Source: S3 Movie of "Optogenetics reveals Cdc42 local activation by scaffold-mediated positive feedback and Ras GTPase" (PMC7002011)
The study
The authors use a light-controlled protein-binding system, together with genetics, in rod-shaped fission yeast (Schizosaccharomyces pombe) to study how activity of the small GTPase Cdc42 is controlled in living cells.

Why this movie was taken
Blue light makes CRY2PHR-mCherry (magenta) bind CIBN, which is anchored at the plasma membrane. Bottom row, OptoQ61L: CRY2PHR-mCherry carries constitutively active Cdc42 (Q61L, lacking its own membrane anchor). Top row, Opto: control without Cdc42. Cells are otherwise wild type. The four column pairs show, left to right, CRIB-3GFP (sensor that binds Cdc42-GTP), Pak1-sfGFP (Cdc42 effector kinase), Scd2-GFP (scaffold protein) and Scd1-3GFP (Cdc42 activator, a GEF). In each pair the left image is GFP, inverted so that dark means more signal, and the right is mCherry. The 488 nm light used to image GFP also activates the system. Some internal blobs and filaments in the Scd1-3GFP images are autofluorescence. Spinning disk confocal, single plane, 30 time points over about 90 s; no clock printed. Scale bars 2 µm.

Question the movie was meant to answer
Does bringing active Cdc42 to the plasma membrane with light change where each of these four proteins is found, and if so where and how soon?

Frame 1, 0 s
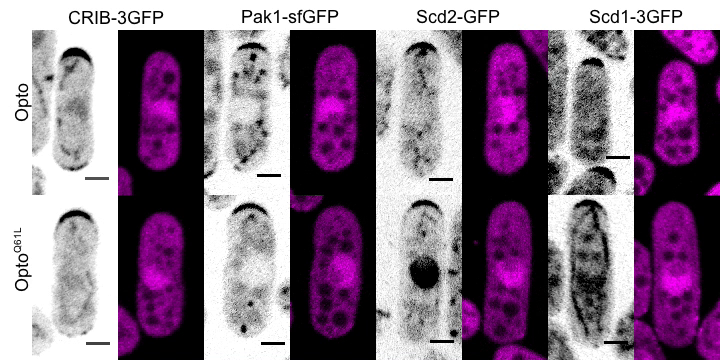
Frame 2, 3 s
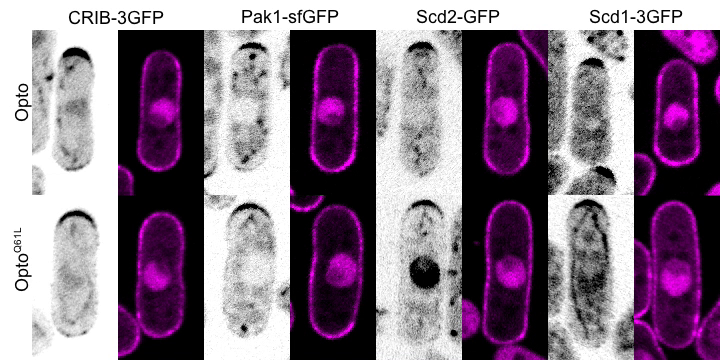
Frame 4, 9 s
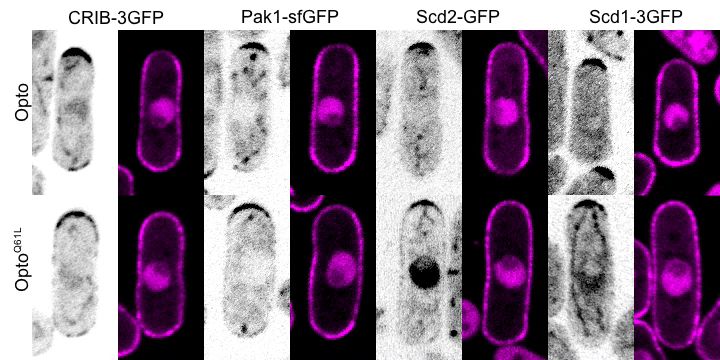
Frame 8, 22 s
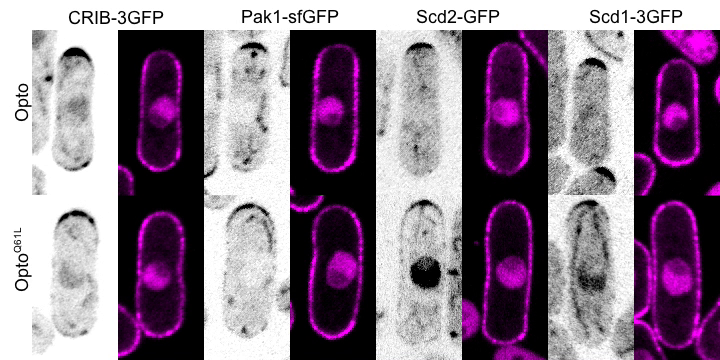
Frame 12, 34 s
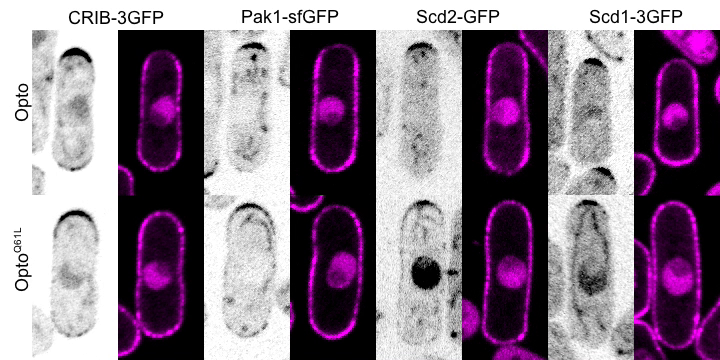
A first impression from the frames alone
The GEF Scd1 is enriched in the Q61L-containing nucleus, away from any plasma membrane. Seen: Scd1 signal stands out over the part of the nucleus where CRY2PHR-Q61L is bright, more than in the control, and stays visible after the filaments fade. By the earlier measurement the ratio is about 2.5–3 at 47–71 s, against about 1.5 in the control. The signal pales toward 84–90 s. Inference: Q61L, probably through Scd2, can hold the GEF without membrane. That would be evidence for the feedback complex in the same cell where side recruitment is unresolved. The nuclear pool may also keep limited GEF from the membrane.

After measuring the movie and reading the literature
Nuclear Scd1 is real but not Q61L-specific
In the one measured cell carrying always-active Cdc42, more of its activator Scd1 sits in the nucleus than in the one control cell, but the same paper shows Scd1 in the nucleus of cells with no engineered Cdc42 and even no Scd2 scaffold, so active Cdc42 may add to this pool but is not needed for it.

The tests that would settle the mechanism could not be run: many cells per group, an untagged OptoQ61L cell at the same settings, and direct binding. One figure cell, scd2-K463A, leans against it.

Fission yeast turns Cdc42 on with the activator Scd1, which the scaffold Scd2 links to already active Cdc42. Here active Cdc42 (Q61L) also enters the nucleus, as CRY2PHR does alone. The first reader saw Scd1 concentrated there.

The observation holds, in one measured cell of each kind. At 47-71 s the nucleoplasm/cytoplasm ratio of Scd1-3GFP is 2.47 in OptoQ61L and 1.66 in Opto. The second OptoQ61L cell in Fig 3C looks the same by eye. The excess is there at time zero (1.39 against 0.97), before light can have acted. The later rise reflects faster fading of cytoplasm, and the late paling equals that of the control nucleus (0.70 and 0.69 left). mCherry leakage is unlikely: mCherry cells without GFP have dark nuclei.

The interpretation is partly supported. For it: Scd2 is massively nuclear with Q61L, and in one scd2Δ cell Q61L adds nothing, 1.74 against 1.82 in one control. Scd1 is also dull in the nucleus of the one scd2(275-536) cell shown, whose Scd2 fragment Q61L does not capture.

Against it: Fig 1A shows conspicuous, non-nucleolar Scd1-3GFP in nuclei of cells lacking Ras1, Scd2 or both, with no optogenetic Cdc42. Scd1 has its own nuclear pool, apparently prominent when it is lost from the cortex. Since Q61L traps Scd2, displaced Scd1 could enter the nucleus without being held by anything. The scd2-K463A cell, predicted not to bind Scd1, keeps some nuclear Scd1. Scd1 avoids the nucleolus while Scd2 does not. Spatial agreement with mCherry is no help, being 0.94 in controls too.

I favour a basal pool plus an Scd2-dependent addition (about 0.4), over displacement alone (0.3) and cell variation (0.25). This extends only to the cells counted.

The paper reports nuclear sequestration of Scd2 and suggests that it lowers cortical Scd1; a reviewer asked about nuclear regulators and the answer names Scd2, not Scd1. Nuclear Scd1 is pictured, but I found no description or plot of it; S6 Fig was not opened. Nuclear sequestration of budding yeast Cdc24 by Far1, mentioned in PMC13108886, is the natural parallel.

The decisive test is nuclear Scd1 in the authors' existing sets of more than 20 cells: scd2+, scd2Δ and K463A, with and without Q61L. Displacement predicts that all scd2-defective groups match scd2+ OptoQ61L; holding predicts that only scd2+ OptoQ61L is raised.

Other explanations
(1) Default nuclear accumulation of Scd1 displaced from the cortex: Q61L titrates Scd2, Scd1 leaves the tip and enters the nucleus by itself. About 0.3. Seen for: Fig 1A, where reduced cortical Scd1 goes with conspicuous non-nucleolar nuclear Scd1; authors attribute reduced cortical Scd1 to Scd2 sequestration. Against: scd2Δ Opto should then match OptoQ61L, but is 1.82 against 2.47 (1 cell each, separate experiments). Mechanism untested.
(2) Cell-to-cell or cell-cycle variation. About 0.25. For: nuclear intensity varies greatly between neighbours of one genotype in Fig 1A; 1 measured cell per group. Against: both OptoQ61L scd2+ cells shown in Fig 3C have it, but these were chosen for print.
(3) mCherry bleed-through, autofluorescence or display scaling as the whole cause. About 0.05. Against: mCherry cells without GFP have dark nuclei in GFP (S3B, the labelled RFP control cells; imaged with CRIB cells, not Scd1); displayed nuclear mCherry is 216 in Opto and 199 in scd2Δ Q61L against 196 here, without the GFP excess; Pak1-sfGFP is lower in the nucleus than in cytoplasm. Not excluded: a partial effect on the ratio.

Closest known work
Nearest: PMC7002011 (opened; the source). Same: non-membrane Q61L holds Scd2 in the nucleus, with a suggested cost to cortical Scd1; nuclear Scd1 is pictured. Left as new: only the measured, apparently scd2-dependent extra nuclear Scd1 with Q61L, in one measured cell. PMC7565336 (opened; same CRY2-Cdc42 system): CRIB and Scd2 weakly nuclear normally; Scd1 in a quaternary complex with Cdc42-GTP, Pak1 and Scd2; no nuclear Scd1 in passages read. PMC13108886 (opened): mentions that Far1 sequesters the budding yeast GEF Cdc24 in the nucleus and that fission yeast lacks an obvious Far1; similar phenomenon, different adaptor. PMC6080602 (opened): Scd1/Gef1 paper, only reference-list hits for 'nuclear'. PMC5536948 (opened): budding yeast optogenetics, nuclear hits concern Whi5. From memory, unverified: older work on Scd1 in the nucleus/spindle with Moe1; one search did not find it.

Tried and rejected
Automatic masks in a check picked a neighbouring cell for Opto Scd1, so that row is discarded; the OptoQ61L Scd1 cytoplasm mask there also took in a neighbour. A check failed on scd2Δ after giving valid scd2+ results; a check measured all four with masks checked by eye. GFP-mCherry correlation was rejected as evidence of co-binding, because it is as high in Opto (0.94). A light-driven rise in nuclear Scd1 was rejected: absolute nuclear signal only falls. Late loss as movement to the membrane was rejected: it matches Opto fading. Figure cells (Figs 1A, 3C, 5E) were judged by eye only.

